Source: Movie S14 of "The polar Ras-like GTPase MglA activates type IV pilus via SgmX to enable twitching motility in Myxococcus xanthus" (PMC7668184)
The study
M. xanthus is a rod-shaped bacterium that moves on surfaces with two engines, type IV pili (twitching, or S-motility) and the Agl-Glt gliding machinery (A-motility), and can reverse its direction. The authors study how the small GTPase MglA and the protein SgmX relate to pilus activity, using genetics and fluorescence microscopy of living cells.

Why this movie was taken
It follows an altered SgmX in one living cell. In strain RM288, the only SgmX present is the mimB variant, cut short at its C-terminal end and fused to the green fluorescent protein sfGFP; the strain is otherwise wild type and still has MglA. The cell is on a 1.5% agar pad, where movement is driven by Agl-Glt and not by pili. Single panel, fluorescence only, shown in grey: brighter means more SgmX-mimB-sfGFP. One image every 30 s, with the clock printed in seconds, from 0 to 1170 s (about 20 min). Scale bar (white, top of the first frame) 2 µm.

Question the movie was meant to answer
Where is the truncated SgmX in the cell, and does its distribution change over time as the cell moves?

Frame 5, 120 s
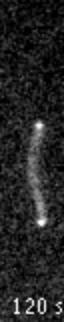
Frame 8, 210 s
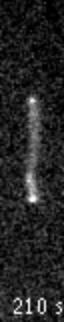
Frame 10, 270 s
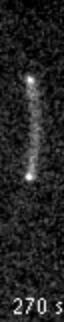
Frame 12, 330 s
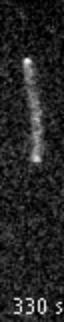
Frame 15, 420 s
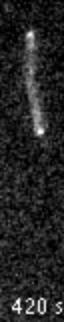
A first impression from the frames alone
After the reversal the cell retraces its own winding track, re-entering a kink its tail left about 9-10 min earlier. Seen: going out, the rear pole passed a kink between about 150 and 210 s, swinging sideways by several tenths of a micrometre. On the return, the same pole, now in front, swings the opposite way by about 0.4-0.5 µm at almost the same place (750-780 s). Whole-body shapes also pair up at matching positions: 150 with 780 s, 120 with 840 s, 210 with 750 s. Note 11 read the 780 s turn as a new deflection by unseen agar or slime and did not link it to the outbound path. Established: A-motile M. xanthus leaves slime and tends to follow slime trails. Inference: a mark left on or in the agar (slime or a shallow groove) guides the new front. Passive body shape is not enough, because the body had wholly left the kink before returning. Sideways image jitter of up to 0.2 µm limits precision, but is smaller than the swing.

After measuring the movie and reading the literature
Gliding bacterium retraces its winding path after reversing
In the one gliding cell filmed, after a single reversal the new front end steered back through the bends its tail had left 2 to 16 minutes earlier, to within about a tenth of a micrometre sideways; what guided it cannot be seen.

What cannot be tested comes first: this is one cell and one reversal, with no image of slime or furrow, no frames before 0 s, no fixed reference, no pilus mutant and no second gliding cell. The cause is therefore inferred.

Myxococcus xanthus glides along its long axis and now and then swaps front and back. This cell moves up the field for about 8.5 min and back down for about 11 min. The first reader proposed that the new front re-enters a kink that it, as the tail, had left earlier.

The pixels support this. I traced the midline in all 40 frames. Within each leg the bends stay put while the body slides through them (residual 0.73 px, 0.05 µm). The outbound and return tracks coincide over 10.5 µm of ground the cell had wholly left: raw difference 0.09 µm rms, against 0.35 µm for the mirrored track. The kink was empty for about 9-11 min, other parts for 2 to 16 min. The swing is 0.61 µm out and 0.44 µm back at almost the same height. The old track predicts the leading tip to 0.11 µm, against 0.20 straight-ahead and 0.36 mirrored, and is the better guide at the tip in 13 of 15 frames. Random paths of like curvature match as closely in 0.04% of cases.

Against it: on shape alone 4% of random paths match as well, the swing has the wrong sign in 3 of 15 frames, and the return track lies about 0.5 µm further along. Slow drift would explain that, but the two legs prefer different drift rates.

So this cell's front was probably guided by something fixed on the surface. Its own slime is the natural candidate; a furrow or an older trail would give the same tracks. A stored bend in the rod is unlikely, since the kink had left the body.

Other movies do not settle it. Of two twitching cells that reverse, one returns to its kink after straying 0.2-0.3 µm (S3) and one departs by up to 1.5 µm (S11; on coated glass). Neither tests gliding on agar.

The source paper prints this cell in Fig. 4F but discusses only static polar SgmX-mimB. The behaviour is already known: PMC4550276 states that cells tend to follow their own trails after reversal, citing Burchard 1982, which I could not open.

Verdict: a real, measured example of an established behaviour. Only the precision and age of the mark add something, from one cell. A slime stain, with many reversing pilus-less cells on fresh agar, would separate own trail from older feature.

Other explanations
1) An older feature on the pad (another cell's trail, scratch) guided both passages. For: both legs would match equally well; nothing before 0 s is seen. Against: nothing specific. About 25%. Not separable here.
2) The rod's own bent shape or stored bend. For: track bends repeat roughly every body length (my reading of the trace). Against: the kink was outside the body for about 9-11 min; the body takes each bend at fixed places on the agar (within-leg residual 0.73 px); null paths of like curvature miss by a median 11.6 px. About 5%.
3) Chance. For: shape correlation alone p about 0.04, one cell, about two bends. Against: position and shape together p 0.0004, though that null borrows its curvature from the return track itself. About 3%.
4) Stage jitter or drift. For: jitter up to 0.2 µm, probable axial drift. Against: a rigid shift cannot bend a midline, and tracks match without registration. Below 2%.
5) Pili pulling the cell along a line. The paper says pili do not drive movement on 1.5% agar; untested in a pilus mutant, and it would not by itself choose the old path.

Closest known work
Nearest: PMC4550276 (opened) states that cells tend to follow their own trails after reversal (citing Burchard 1982) and proposes that a single cell traces back its own trail while reversing and so reinforces it. Same behaviour; differs in being a population model, with no sub-micrometre path comparison in the passages read. Left as new: only the lateral precision (about 0.1 µm) and mark age (2-16 min) for one cell.
PMC4881031 (opened): trail-following guided by furrows and matrix in M. xanthus; multicellular, not one reversing cell.
PMC3721248 (opened): slime and outer-membrane material are left behind gliding cells, and cells follow trails of others; no retracing measured in the passages read.
PMC2230681 (opened) and PMC4415783 (opened): models with slime-trail following.
PMC221450 (Burchard 1982): not in the open collection; known only through citing papers, so it may already hold these numbers.

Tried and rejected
Background registration in Movie S11 gave correlations of only 0.08-0.23 with no consistent shift, so it was not used. A constant-curvature prediction of the tip did worse than straight-ahead and is kept only as a baseline. Movie S11 first looked like a gliding counterexample (return tip 1.2-1.5 µm off its former path), but Fig. 3C shows it is twitching on coated glass; it therefore does not count against gliding on agar, nor does S3 count for it. Movies S6 and S7 show colonies at 1 min intervals of strains lacking the polarity genes, and S12 a cell that does not re-enter vacated ground in the frames viewed: not testable.

